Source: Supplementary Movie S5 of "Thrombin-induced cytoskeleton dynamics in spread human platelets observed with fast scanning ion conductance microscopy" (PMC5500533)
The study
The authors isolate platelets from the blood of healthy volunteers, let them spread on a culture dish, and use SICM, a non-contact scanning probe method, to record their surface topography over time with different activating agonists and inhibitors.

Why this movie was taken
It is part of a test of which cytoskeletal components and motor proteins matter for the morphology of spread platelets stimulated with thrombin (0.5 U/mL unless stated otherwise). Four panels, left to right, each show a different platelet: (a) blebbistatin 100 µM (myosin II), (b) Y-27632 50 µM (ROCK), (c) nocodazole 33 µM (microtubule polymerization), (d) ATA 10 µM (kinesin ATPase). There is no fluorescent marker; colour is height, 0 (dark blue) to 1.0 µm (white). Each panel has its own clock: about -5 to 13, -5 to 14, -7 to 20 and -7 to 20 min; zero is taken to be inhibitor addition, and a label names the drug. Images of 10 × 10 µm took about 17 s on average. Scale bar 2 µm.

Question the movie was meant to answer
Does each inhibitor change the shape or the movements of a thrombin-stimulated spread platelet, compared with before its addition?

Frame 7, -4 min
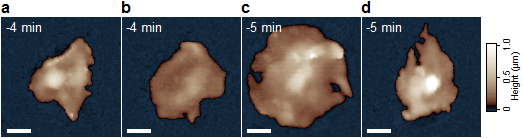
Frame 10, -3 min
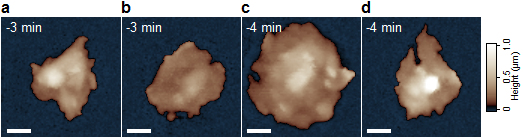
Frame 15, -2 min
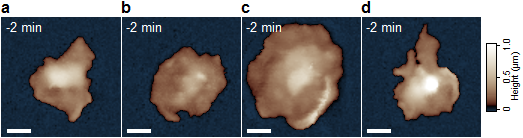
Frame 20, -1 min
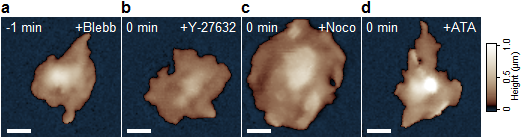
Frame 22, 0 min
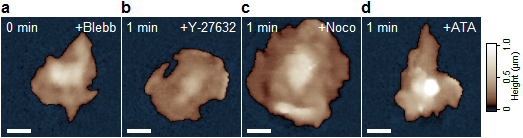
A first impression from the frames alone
Ruffle activity appears to travel around the margin in one rotational sense, before and during nocodazole. My notes treated c's rims as separate local cycles. In sequence they look like fronts moving clockwise as displayed. The main raised feature is at the upper-right margin in frame 7, at the right flank in frames 9-13, at the lower right in frames 15-20, at the bottom in frames 22-25 and at the lower left in frames 26-30. A second run goes from the upper-right shoulder (frame 30) to the right (frame 32) and lower right (frames 34-36). A third goes from the lower left (frame 58) to the upper left (60), top (62-64), upper-right shoulder (66-68), right (70-72) and lower right (75). By eye a half turn takes several minutes, or a few micrometres of margin per minute. That is far slower than the scan, so scanning alone should not create it. Laterally moving edge waves are known in other spreading cells. Here they would suggest an excitable actin system with a refractory zone behind the front that does not need new microtubule growth. I linked the fronts by eye, and other rims coexist, so the link needs testing.

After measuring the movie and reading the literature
Ruffles creep around one platelet's edge
In one thrombin-stimulated platelet, raised ruffles creep sideways around the rim, clockwise in 5 of 6 tracked runs, but that count could be chance, and the source paper already reports such edge waves with no preferred direction.

The claim that ruffles circle this platelet in one sense does not hold as a rule. Of six moving tracks, five go clockwise and one goes back (frames 48-52), a split that chance could give. The direction index is not significant over the whole movie (p=0.27) or just after nocodazole (20-38, p=0.65), and edge motion in 57-75 is counterclockwise (p=0.025).

What is real is sideways travel. I unwrapped the rim into angle-time maps of height and edge position. Raised bands run clockwise from upper right to lower right (5-20, 105 degrees), from the bottom to lower left (23-30, 88 degrees), over the upper-right shoulder (29-32), and from the bottom over the left to the top (55-70, 185 degrees). Speeds are 21-47 nm/s. Shuffled data seldom give such long bands, although I did not compute a direct p value for the two that met the strict criterion. Before the drug the clockwise bias in height is significant (1-19, p=0.002). A local flow index is kinder to the whole movie (p=0.014), so the answer depends partly on the measure.

Two technical worries remain. Coarse sampling inflates directionality: in the 4 s movie S3a waves are faster and reverse, and keeping every fifth frame more than doubled the index. And by one measure both sides of S5c drift downwards early on; a raster delay of at most one frame is too short to create bands lasting 8-16 frames, and other platelets drift the other way.

Moving edge tracks occur in 9 of 10 thrombin sequences, in either sense: S5d 5 to 0 clockwise, S2 9 to 4, S5a 2 to 4, S1b 0 to 2. The unstimulated platelet, and those late after cytochalasin D or dynein inhibitors, show little edge motion.

The source paper already describes these waves: along the edge, sometimes reversing, 30-100 nm/s, no preferred direction, with nocodazole not reducing activity in seven platelets. It does not give direction per platelet.

Mechanism is untested here. Nothing labels actin, no refractory zone was measured, and this cell adds little on microtubules because its significant directional window precedes the drug. The small lead left is direction memory within a cell, strongest in S5d and early S5c. It needs thrombin-only platelets imaged around the whole margin every 4 s or faster, with direction scored per cell.

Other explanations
Not mutually exclusive. 1) Chance agreement in sense among separate local waves: 5 of 6 does not exclude it (about 50%). Chance does not readily explain the long individual bands. 2) Undersampling: in S3a (4 s frames) edge waves cross about 4 um in under a minute and reverse; keeping every fifth frame raised the direction index from 0.21 to 0.52-0.64, same sign. The slow rotation may be the drift of faster reversing waves (about 30%). It cannot be settled here because S5c exists only at about 22 s. 3) Scan artefact (about 5%): raster delay is at most about one frame, while the long bands last 8-16 frames. Against dismissing it: in 1-38 right and left halves both show apparent downward motion by lagged correlation, though left height flow is clockwise (+0.57) and left edge -0.12. Other platelets move up on the right (S5a -0.69, S4b -0.79 height). 4) Nocodazole causing it (about 5%): the first run starts about 5 min before. 5) Whole-platelet rotation (about 2%): central mound does not turn with the bands, by eye.

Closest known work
PMC5500533 (source; the only paper opened): same edge waves, similar speeds, nocodazole-insensitive activity. Left as new is only the per-cell description: tracks of about 2.9 and 5.8 min for the 88-185 deg runs, against lifetimes near 100 s, and 5 of 6 in one sense. Abstracts only, not opened: PMC3305346 (boundary curvature waves in Dictyostelium, about 35 um/min), PMC3080874 (actin-driven membrane waves in fibroblasts, insensitive to myosin II inhibition), PMC5481797 (circular dorsal ruffles as actin fronts). These differ in cell, location or speed. Seven searches were made, so absence from print is not shown.

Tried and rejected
Whole-movie single rotation in S5c (D not significant). Edge radius as independent support (weak early, reversed late). A clockwise bias common to all platelets (mixed). Shuffled and standing-pattern nulls as the source of the long bands. Decimating S3a: coarse sampling inflates the index. Not possible here: faster imaging of the whole S5c margin, live actin label, a proof of microtubule loss, a refractory-period measurement on so few waves.

